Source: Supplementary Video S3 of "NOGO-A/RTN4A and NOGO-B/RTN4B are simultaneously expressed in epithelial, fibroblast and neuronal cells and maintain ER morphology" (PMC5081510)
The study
The authors examine the isoforms NOGO-A/RTN4A and NOGO-B/RTN4B, membrane-associated proteins of the reticulon family, in cultured human hepatoma cells, mouse fibroblasts and mouse primary neurons. They ask where the proteins are located and what happens to the endoplasmic reticulum (ER) and the cell when RTN4B levels are raised or lowered.

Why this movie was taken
It is part of the RTN4B overexpression experiments. Live human hepatoma Huh-7 cells were filmed after 24 hours of expression. Left panel (labelled Hsp47-GFP): a control cell expressing Hsp47-EGFP, a soluble marker of the ER lumen. Right panel (labelled RTN4B-GFP): a cell expressing EGFP-tagged RTN4B. Both panels are greyscale EGFP fluorescence, and they show different cells. Images were taken at 1 frame per second, 59 frames in all (about 1 min); playback is 10 frames per second. The video legend says laser-scanning confocal, while the general methods describe another microscope for live videos, so the microscope is uncertain. Scale bar 10 µm.

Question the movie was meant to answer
How do the form and the behaviour over time of the labelled ER compare between a cell expressing RTN4B-EGFP and a control cell expressing Hsp47-EGFP?

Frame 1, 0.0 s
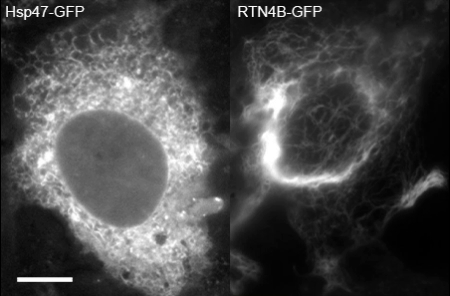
The endoplasmic reticulum (ER) is one continuous membrane system running from the nuclear envelope through sheets and dense networks into peripheral tubules. It normally remodels within seconds as tubules extend along microtubules, slide and fuse into three-way junctions. From other work, reticulons such as RTN4B insert a hairpin into the outer membrane leaflet, stabilising the high curvature of tubules and sheet edges. The experiment asks whether excess RTN4B changes the network's form and its motion.

In the control cell, Hsp47-EGFP fills the lumen of a dense perinuclear ER that opens into polygonal tubules toward the periphery. The ER borders a smooth nucleus, whose grey interior is probably partly out-of-focus ER light. Small rounded gaps are organelles excluding the ER, perhaps lipid droplets or vacuoles.

In the other cell, RTN4B-EGFP marks long, thin, often curving strands, some gathered into a thick bundle near the cell edge. An intense accumulation wraps around roughly two-fifths of the nuclear rim; its signal is too strong to show what membrane lies inside it. Strands crossing the nuclear area probably lie above or below the nucleus. This suggests a more tubular, bundled ER, but RTN4B prefers curved membrane and could leave flat sheets unlabelled, so marker choice contributes to the contrast. Dynamics cannot be judged yet.

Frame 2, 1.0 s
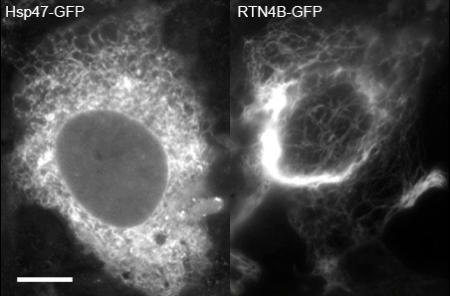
The RTN4B-EGFP network kept its layout over this second. The loops and crossings of strands over the nucleus can be matched one to one, and the thick bundle at the cell edge is unmoved. The RTN4B-rich ER along the nucleus looks brighter and broader, but the strands around it also brighten without rearranging. One second is too short for new synthesis, or for enough protein to flow in, so this is most likely a change in exposure or display and not recruitment of RTN4B.

The control ER also keeps most of its peripheral polygons, with at most slight shifts of tubules that I cannot separate from noise. In other cells, ER tubules extend or slide at up to roughly a micrometre per second, but only a fraction move at any moment. Stability over one second therefore does not show that excess RTN4B immobilises the ER; that needs a longer comparison with the control.

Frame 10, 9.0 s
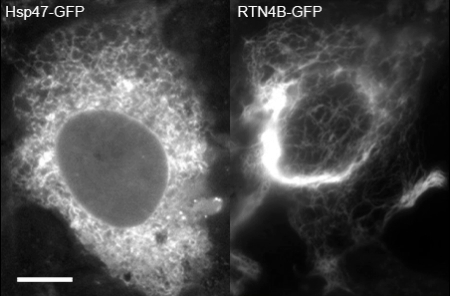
The two ER networks now behave differently. Over these eight seconds the control cell remodels its peripheral ER: many rounded meshes along the upper cell edge have changed shape or been replaced by differently connected polygons. In one open mesh about 3 µm wide, tubules push in from about 2 s and subdivide it by about 5 s. The nucleus and the brightest perinuclear patches stay put, so this is local tubule movement and not drift of the cell. Probably tubules slide on microtubules and junctions shift or fuse, as known from other cells, but whether each contact is a fusion cannot be seen.

The RTN4B-EGFP network barely changes. The loops over the nucleus and the edge bundle keep their layout, with only small shifts among the finer strands; the dense perinuclear accumulation keeps its outline, though movement inside it would be hidden. One guess is that excess RTN4B, which forms oligomers in curved membrane (PMC10373298), stiffens tubules or holds them in bundles, limiting sliding and new junctions. However, this is one cell per condition, and movement inside unresolved bundles would go unseen.

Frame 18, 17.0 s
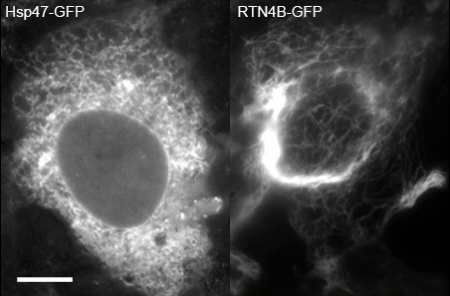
The control ER keeps remodelling at much the same pace, which points to continuous turnover and not a passing burst. Peripheral tubules have again redrawn meshes along the upper and left cell margins, where a few larger open polygons now stand out, yet the network covers the same territory, so rearrangement seems roughly balanced. The dense ER beside the nucleus also changes its fine texture, while the nucleus and the largest ER-free gap stay in place. A few Hsp47-EGFP-bright puncta near the nucleus jostle by about a micrometre or less: two that lay about 1 µm apart at 9 s draw together to about half that by 17 s, so that they nearly merge into one spot. They could be dilated ER or vesicular compartments, which one marker cannot distinguish.

The RTN4B-EGFP network still holds its loops, perinuclear accumulation and edge bundle, with slight bending of fine strands, mainly in the periphery. It is therefore restrained but not frozen. This persistence fits stabilised or bundled tubules, but altered microtubule attachment could look the same, and neither is tested here.

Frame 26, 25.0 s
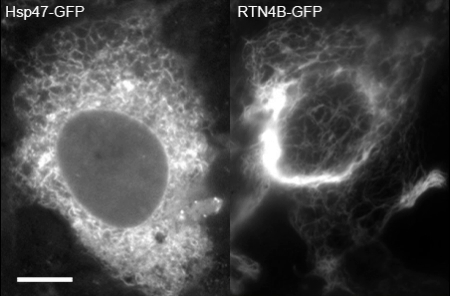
The control ER keeps reshaping its membranes while the cell's overall organisation holds. Tubules along the upper and right margins have redrawn their polygons again, and the mesh there now looks more open. Hsp47-EGFP can diffuse within the lumen, but that alone would not move mesh outlines, so the tubules themselves must be shifting. The dense ER around the nucleus also changes its fine pattern from second to second, whereas the nuclear envelope, continuous with this ER, keeps its smooth outline. It is probably held in place by the lamina and pore complexes. The large ER-free gap keeps its place but narrows by roughly a fifth, as if neighbouring ER pressed in or the enclosed body shifted in depth. The two neighbouring bright puncta part again from about 19 s, to nearly 1 µm, so they were two bodies passing close together and had not fused for good.

The RTN4B-EGFP loops over the nucleus, perinuclear accumulation and edge bundle persist. Above the nucleus, finer strands shift slightly and a long oblique strand stands out more, by sliding, alignment or a small focus change. Mobility is thus retained in thin strands, which fits restraint by bundling, though not proof of it.

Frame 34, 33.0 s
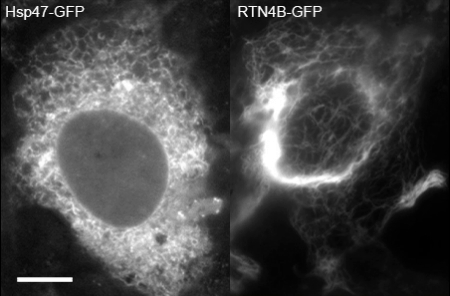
The control ER keeps remodelling by small, steady steps. From one second to the next most peripheral polygons above the nucleus can still be matched, but by 33 s many have changed outline or neighbours, with no sudden burst or collapse. This fits many independent tubule slides and junction shifts. In other cells, motors, growing microtubule tips and atlastin-driven fusion power such events, but none of these is labelled here. The bright perinuclear patches hold position while the mesh around them changes, probably because membrane is packed more densely there and has less room to move. The large ER-free gap widens slightly again, so its earlier narrowing was temporary. The paired bright puncta close up once more and are hard to tell apart for several seconds.

The RTN4B-EGFP network keeps its perinuclear accumulation, edge bundle and most loops over the nucleus, but it is not without new structure. From about 30 s a thin strand roughly 2 µm long becomes visible inside one loop over the nucleus, running in from the loop's rim, and it remains at 33 s. A tubule has probably grown or slid into the loop, though one rising into focus would look alike. A slow, local addition of this kind favours restrained rather than arrested remodelling; RTN4B-poor membranes could also be moving unseen.

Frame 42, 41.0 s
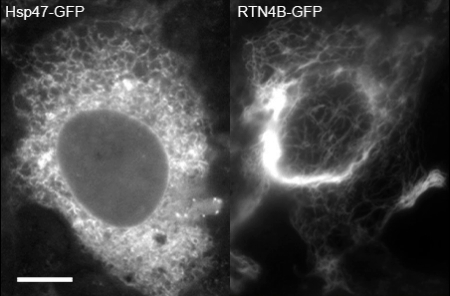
The control ER keeps turning over its peripheral network while its territory stays constant. Above the nucleus, many tubule polygons have again changed outline or neighbours, and several now stand open and clear-edged, whereas the nuclear envelope and bright perinuclear patches hold still.

The paired Hsp47-EGFP-bright puncta beside the nucleus move apart again. They are poorly resolved at 33 s and lie about 1.4 µm apart by 41 s, the widest so far, while the surrounding ER stays in place. Two bodies were already distinct at 9 s and again near 20 to 26 s, so this is another parting of neighbours and not a division. Such independent motion makes small vesicular or dilated compartments more likely than fixed swellings of the network, but whether they remain connected to the ER, or to each other, is unknown.

The RTN4B-EGFP network keeps its perinuclear accumulation and edge bundle. Over the nucleus, fine strands bend and some crossings shift slightly, but most loops can still be matched, and the strand that appeared inside one loop has become clearer and persists. The contrast with the control has thus lasted about 40 s, supporting restrained remodelling of the RTN4B-labelled membranes without identifying its cause.

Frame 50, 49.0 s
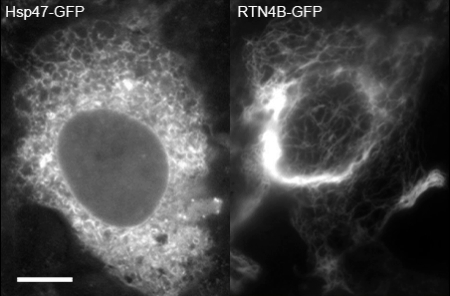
The control ER is still redrawing its network within an unchanged territory. Polygons along the upper and left margins have again changed outline or neighbours, in small steps spread over the eight seconds. Below the nucleus, small ER-free gaps stand out more clearly beside the long-lived large one. Membranes may be parting around organelles there, but a slight focus change could also reveal gaps that already existed.

The two Hsp47-EGFP-bright puncta beside the nucleus stay bright and draw back together, from about 1.4 to 1 µm apart. Their repeated approach and parting, without lasting fusion or loss, fits two neighbouring bodies that are confined or tethered near one spot, perhaps by the surrounding ER or the cytoskeleton; this is a guess.

The RTN4B-EGFP network keeps its perinuclear accumulation, edge bundle and most loops over the nucleus. Its finer mesh, in the thin part of the cell on the far side of the accumulation, does rearrange: the outer part of a long strand that had reached the cell margin fades between about 41 and 45 s and does not return. That tubule has probably slid away, detached or left the focal plane. Remodelling is therefore slow but real in this cell, and its restraint relative to the control now extends to nearly 50 s.

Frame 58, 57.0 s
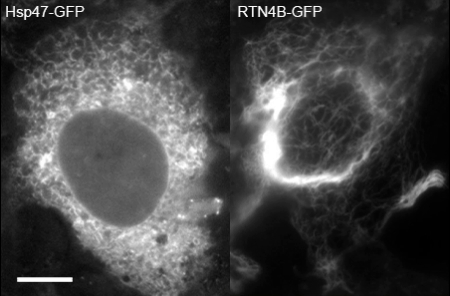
The control ER remodels to the end of the recording, if a little less in some regions than at the start. Above the nucleus and along the left margin, tubule polygons again change outline or neighbours over these eight seconds, while the nuclear envelope, bright perinuclear patches and large ER-free gap hold position. Most of the smaller gaps below the nucleus are still there, only slightly fainter, so organelles probably occupy them. The paired bright puncta close to about 0.75 µm and then part slightly, still bright.

The RTN4B-EGFP network ends with its perinuclear accumulation, edge bundle and most loops over the nucleus still recognisable; the strand added inside one loop persists, and other fine strands mostly bend. The edge bundle shows parallel strands, as it has throughout, which fits tubules gathered side by side.

Over about a minute, then, the RTN4B-labelled ER is more strand-like and less mobile than the control ER. The fine pattern of the control periphery correlates only about 0.4 to 0.55 with its state near the start, against about 0.8 to 0.97 for RTN4B-labelled regions. Tubule stabilisation, bundling or altered microtubule attachment could explain this. Two cells with different markers cannot separate these, nor exclude unseen movement in RTN4B-poor membranes.

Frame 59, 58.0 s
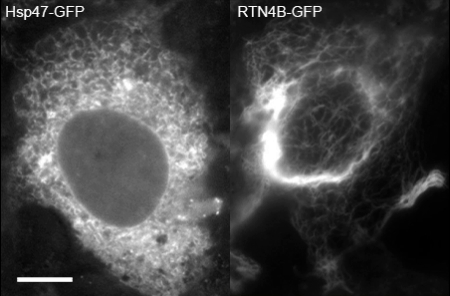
Neither ER network reorganises in this last second, so the step shows how gradual the control cell's remodelling is. Its perinuclear patches and most peripheral polygons can be matched one to one, with only fine changes in mesh texture around the nucleus, close to the frame-to-frame noise. The larger differences seen over eight-second intervals therefore probably accumulate from many small tubule slides and junction shifts. The Hsp47-EGFP-bright puncta at the right cell margin, and the pair beside the nucleus, keep their places and their signal.

The RTN4B-EGFP loops over the nucleus, perinuclear accumulation and edge bundle also match, as they did across far longer intervals. Over one second the two cells look almost equally stable, so the case for restrained remodelling rests on that longer persistence, and its cause remains open.

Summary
The ER is one continuous membrane system whose tubules, in other cells, slide along microtubules, fuse and are shaped by curvature-stabilising reticulons. In the control cell, the Hsp47-EGFP-filled ER remodels its periphery throughout. Rounded meshes at the upper margin at 0 s have become differently connected polygons by 9 s, one open mesh being subdivided by tubules between about 2 and 5 s, and the mesh is redrawn again by 33, 49 and 58 s. Second-to-second changes are small, so the turnover probably accumulates from many local tubule movements. The nuclear envelope, brightest perinuclear patches and overall ER territory stay nearly constant. Two Hsp47-EGFP-bright bodies beside the nucleus repeatedly approach and part, between about 0.5 and 1.4 µm, and stay bright to the end.

In the other cell, RTN4B-EGFP marks thin curving strands, an intense accumulation around about two-fifths of the nuclear rim and a thick bundle of parallel strands at the cell edge. From 0 to 58 s these keep their layout, and most loops over the nucleus remain recognisable. Remodelling is slow but not absent: a strand about 2 µm long appears inside one loop from about 30 s and stays, and part of a long strand in the thin outer mesh fades at about 41 to 45 s. The early brightening is uniform and probably a display or exposure effect.

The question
The movie answers partly. The RTN4B-EGFP-labelled ER is more strand-like and bundled than the control's dense polygonal network, as the 0 s frame shows. It is also less mobile: between 1 and 57 s the fine pattern of the control periphery falls to a correlation of about 0.4 to 0.55, against about 0.8 to 0.97 in RTN4B-labelled regions. Single-second steps show little difference. The cause remains open, because there is one cell per condition and the markers differ: Hsp47 fills the lumen, while RTN4B favours curved membrane and may miss mobile sheets. Movement inside bundles could be unresolved, and the perinuclear accumulation is too bright on display to show any. An RTN4B-expressing cell with a lumenal marker would be the fairer comparison; with the related RTN4A, such a marker showed an extended network of peripheral tubules in another cell type (PMC6742417).

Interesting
First, RTN4B-rich ER gathers around one part of the nuclear rim throughout. It could be stacked or tangled tubules, perhaps near the centrosome, or an overexpression aggregate. The asymmetry is clear; its meaning is a guess. Centrosome staining, electron microscopy and photobleaching recovery would separate these.

Second, the long strands and the edge bundle resemble cytoskeletal filaments. Tubules may be co-aligned with microtubules or zipped to one another; excess of another tagged ER membrane protein, Sec61β, can bundle ER and microtubules (PMC6019657). I am fairly sure of the form and unsure of the cause. Co-imaging tubulin, then depolymerising microtubules with nocodazole, would test whether the bundles and their stability depend on them.

Third, the control's two Hsp47-EGFP-bright puncta part and rejoin several times within about 1.5 µm without lasting fusion. They could be ER-derived carriers, dilated ER or lysosomes receiving ER protein, perhaps tethered in place. Independent motion is fairly certain; identity and tethering are not. Markers for ER exit sites and lysosomes, with fast volume imaging and photobleaching, could tell whether they remain connected to the ER.

